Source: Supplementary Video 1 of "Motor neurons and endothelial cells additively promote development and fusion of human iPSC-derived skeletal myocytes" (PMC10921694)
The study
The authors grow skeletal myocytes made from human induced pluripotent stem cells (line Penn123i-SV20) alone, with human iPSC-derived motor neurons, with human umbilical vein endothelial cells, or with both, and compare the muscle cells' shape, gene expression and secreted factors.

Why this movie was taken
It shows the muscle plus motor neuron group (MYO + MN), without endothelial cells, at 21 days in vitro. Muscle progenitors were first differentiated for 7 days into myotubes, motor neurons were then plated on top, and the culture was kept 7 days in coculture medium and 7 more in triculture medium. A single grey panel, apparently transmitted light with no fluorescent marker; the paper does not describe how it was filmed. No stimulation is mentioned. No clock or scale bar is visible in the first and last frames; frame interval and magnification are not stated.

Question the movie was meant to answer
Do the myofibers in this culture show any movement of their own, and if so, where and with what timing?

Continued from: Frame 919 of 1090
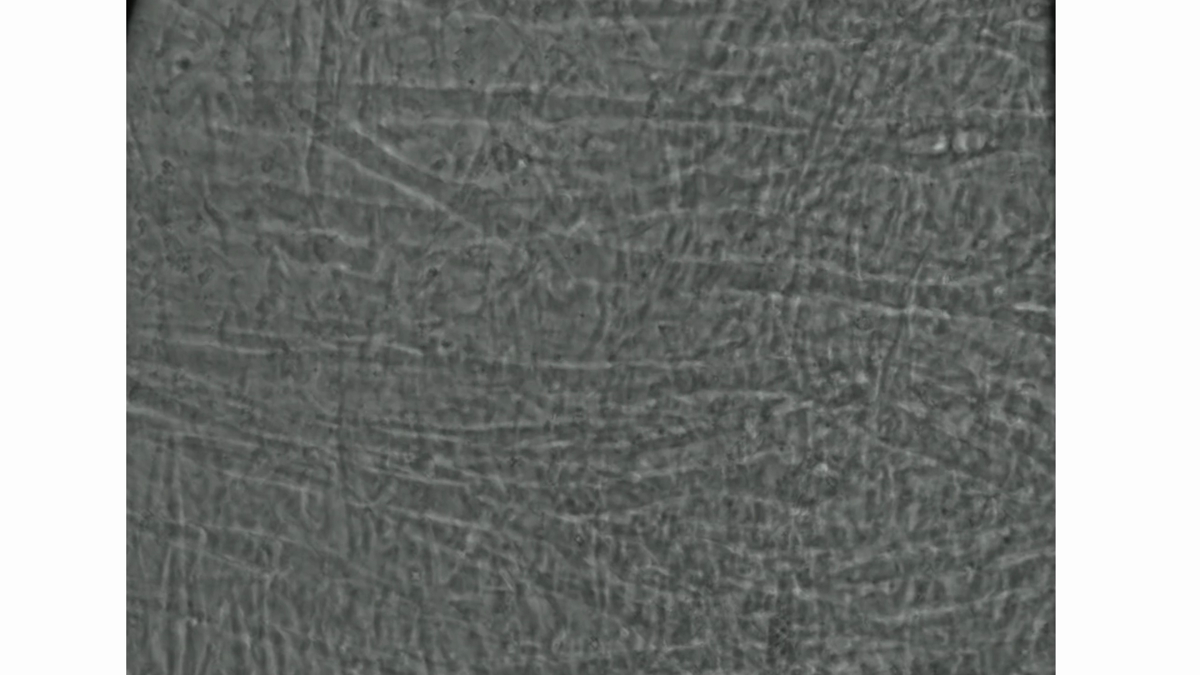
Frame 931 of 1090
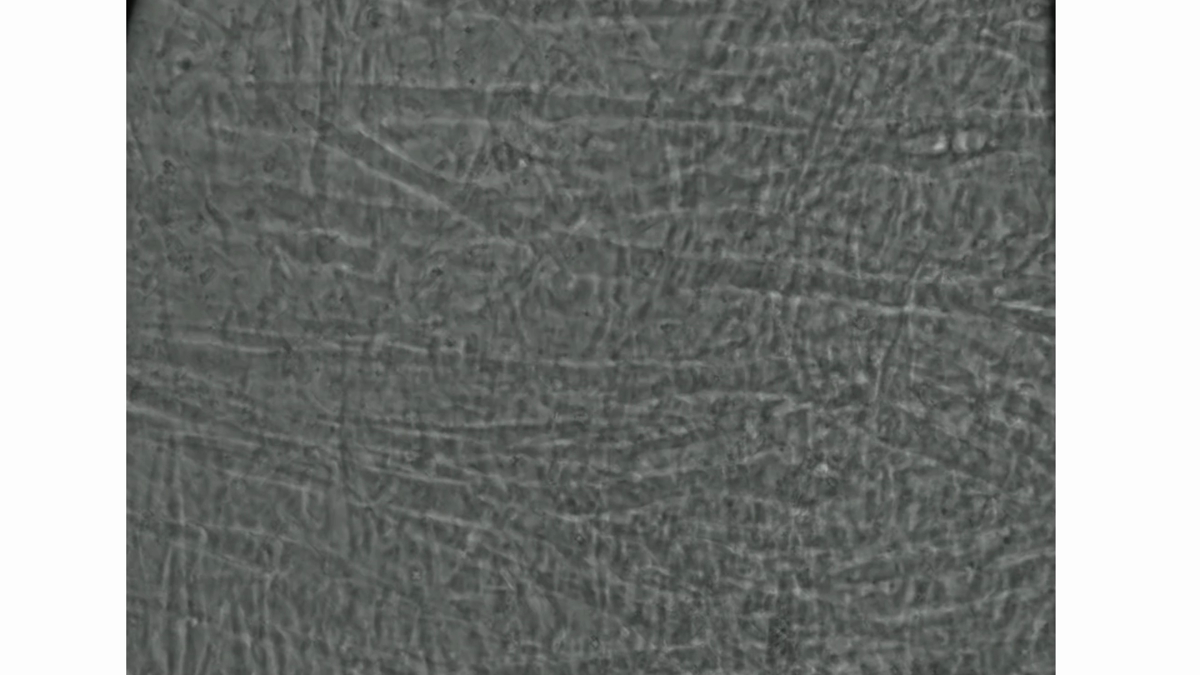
Both sets of myotubes contract together here. Nothing changes from frame 919 to 927, with the arc slack and the cable nearly relaxed. In the picture that first appears at 929, the oblique part has been pulled toward the broad one, the broad part has lifted and straightened, the arc's far end has moved inward, and the curl has become rounded. The small body beside the central cable goes from compact to paired bars in that same picture, and the fibres just below the cable shift with it.

The two therefore start within one picture of each other, and no order between the broad myotube, the curl and the oblique myotube can be read. A common trigger, such as one axon reaching both, would produce this. So would chance, because the cable beats often and the arc's earlier shortenings show no fixed delay after it. The abrupt onset fits rapid calcium-triggered force. The distant refractile cell and the lower layer do not move at all, so the pull stays within these fibres.

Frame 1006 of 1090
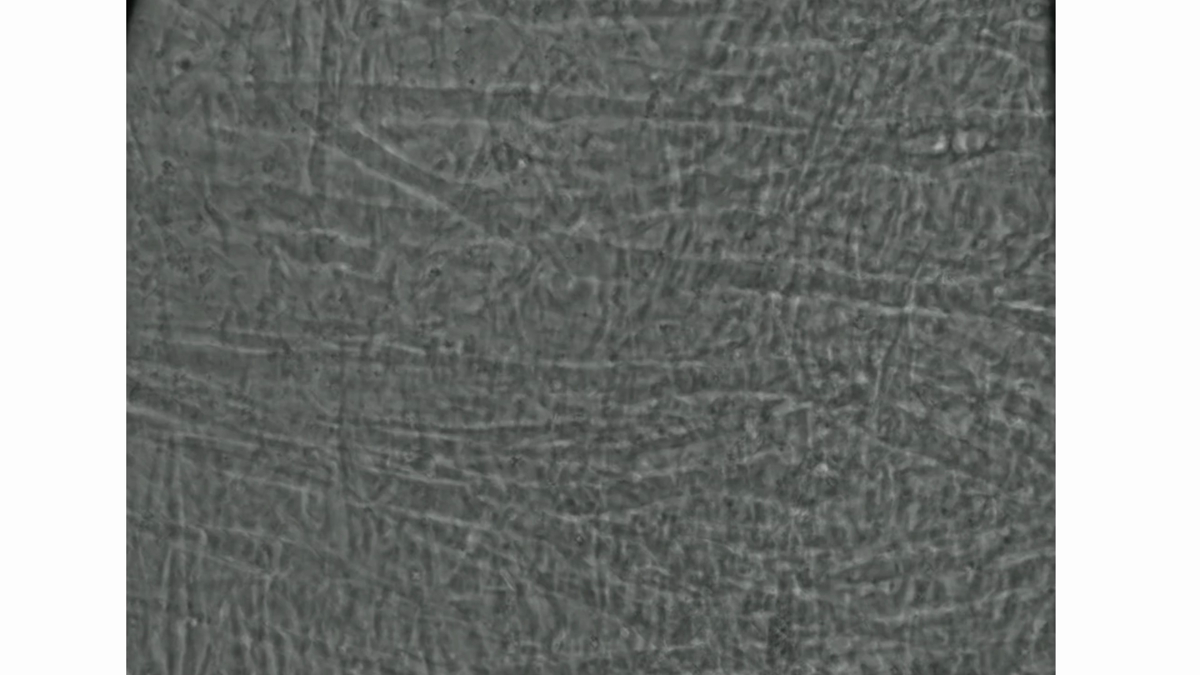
The two sets relax from their joint contraction, separate, and then coincide again. The arc peaks near 937 and lengthens in steps to about 969, staying slack until it shortens abruptly at 987. The cable relaxes faster, is nearly at rest by 957, and gives an extra twitch at 963 that the slack arc does not follow. At 987 both shorten in the same picture, and by 1006 both are about halfway back. The oblique edge reaching further at 943 and 993 is the pulled position, and its shorter form from 956 to 981 and at 1006 is the returning one.

The twitch at 963 without the arc shows that the cable's activation is not enough to trigger it, even though the two have just fired together. The small body follows the cable, compact at 956 and partly returned by 1006.

Fibres at the field margin beside the cable's near end also slip slightly along their length at about 955 and do not come back within this interval. The step is small and unlike a twitch; a loosening attachment or slow tension change could cause it. The far lower layer and the refractile cell stay in place.

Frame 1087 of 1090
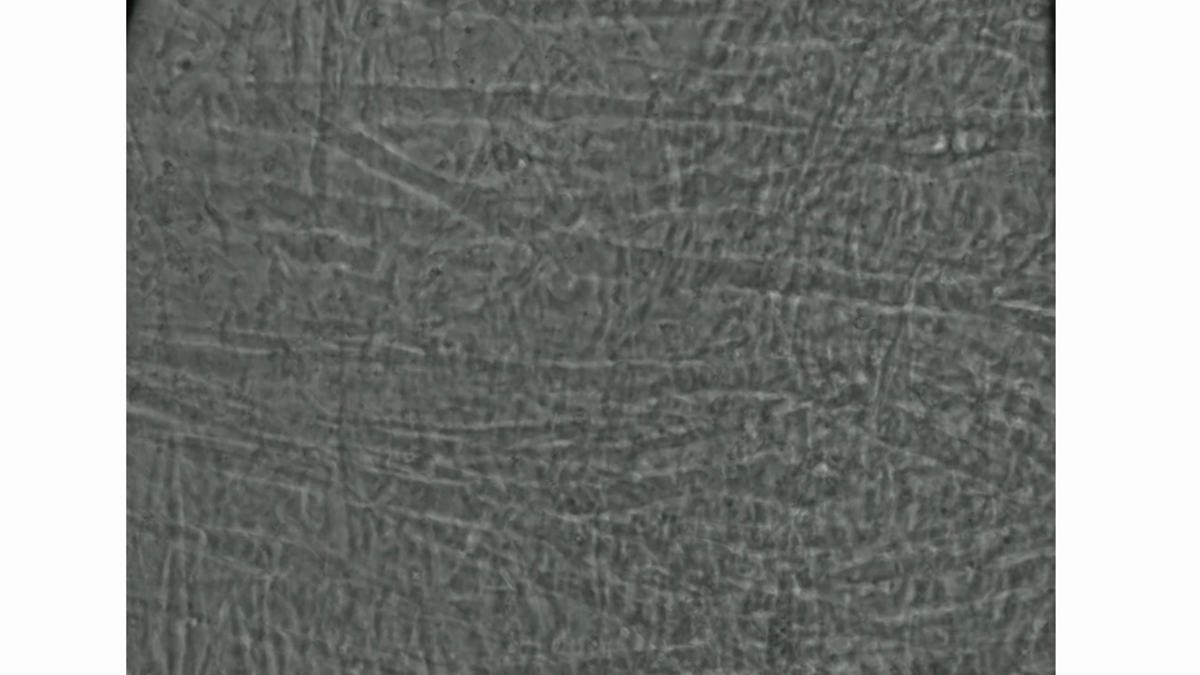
Both sets contract once more before the live record ends. The arc finishes lengthening and is slack at 1019 to 1031, then shortens between about 1033 and 1041. The cable and the fibres just below it twitch at 1019, when the small body is paired, and have mostly relaxed by 1041. From about 1047 the same picture repeats to the end, so the later stillness is not a resting culture. That last picture shows the arc still shortened and the cable near rest, with no visible detachment. Fibres at the margin beside the cable's near end keep a slight lengthwise shift that began near 955.

Across the recording the cable group twitches about 30 times, roughly every 35 frames with small variation. The arc shortens about 23 times at uneven gaps of some 29 to 83 frames, with no consistent delay after the cable. Two local, separately triggered sets of fibres best fit this. The far lower layer and refractile cell stay still, so there is no field-wide synchrony. Whether motor neurons provide either trigger would need a test such as blocking acetylcholine receptors; human stem-cell-derived myotubes can also contract spontaneously [PMC7712960].

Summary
Human iPSC-derived myotubes, under a mat of smaller cells and probable neurites, contract and relax repeatedly without any stimulation being mentioned. In such cells, depolarisation releases calcium from the sarcoplasmic reticulum and myosin pulls on actin; calcium reuptake and elastic recoil then restore the shape. Neither voltage nor calcium is recorded here.

Two sets of fibres move. One is the central cable with the fibres just below it, whose strain is easily followed in a small dark body beside it: compact at rest, drawn into paired bars when the cable shortens. The other is an arc formed by an oblique myotube continuous with, or attached to, the broad myotube across the centre. When it shortens, its two ends approach and its sagging middle straightens. Both shorten abruptly, within one or two successive pictures, and return in several smaller steps. The shifts are small, up to about a tenth of the broad myotube's width. The layer well below and a distant refractile cell stay nearly still, so this is not stage drift. The record is live until about frame 1041; from 1047 one picture repeats.

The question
Yes. Some myofibers move on their own, in two local areas with different timing. The central cable group twitches about 30 times, close to regularly, every 35 frames or so (standard deviation about 5). The arc shortens about 23 times at irregular gaps of 29 to 83 frames. Examples are the cable alone at 551, 591 and 963, the arc alone at 67 and 611, and both together at 129, 449, 929 and 987.

The arc's onsets show no consistent delay after the cable's, so the joint events could be chance. Each distinct picture lasts about six to eight frames, which limits the timing, and the frame interval is unknown, so no rate per second follows. There is no field-wide synchrony. The movie cannot show whether motor neurons trigger either set; human stem-cell-derived myotubes can also contract spontaneously [PMC7712960].

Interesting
First, two neighbouring sets keep different rhythms, one steady and one uneven. The cable might pace itself through its own membrane while the arc receives irregular nerve input, or each might follow its own axon. Confidence is high for the separate timing and low for the cause. Acetylcholine receptor block and, separately, silencing of the neurons would test whether either rhythm depends on nerve.

Second, the arc keeps lengthening in shrinking steps during its long pause from about 545 to 609, so in shorter cycles it is re-activated before it has fully returned. Slow recoil of stretched cells and matrix could explain this, or slow calcium removal. Confidence is high for the displacement and low for the cause. Calcium imaging together with displacement tracking would separate them.

Third, two weaker movements appear elsewhere. The layer far beyond the refractile cell shifts slightly with its own period of about 32 frames, perhaps pulled by a third fibre outside the view, and fibres at the margin beside the cable's near end slip along their length from about 955 without returning. Confidence is moderate that both exist and low for their causes. A wider field at a known frame rate would show whether a third contracting fibre lies outside this one.

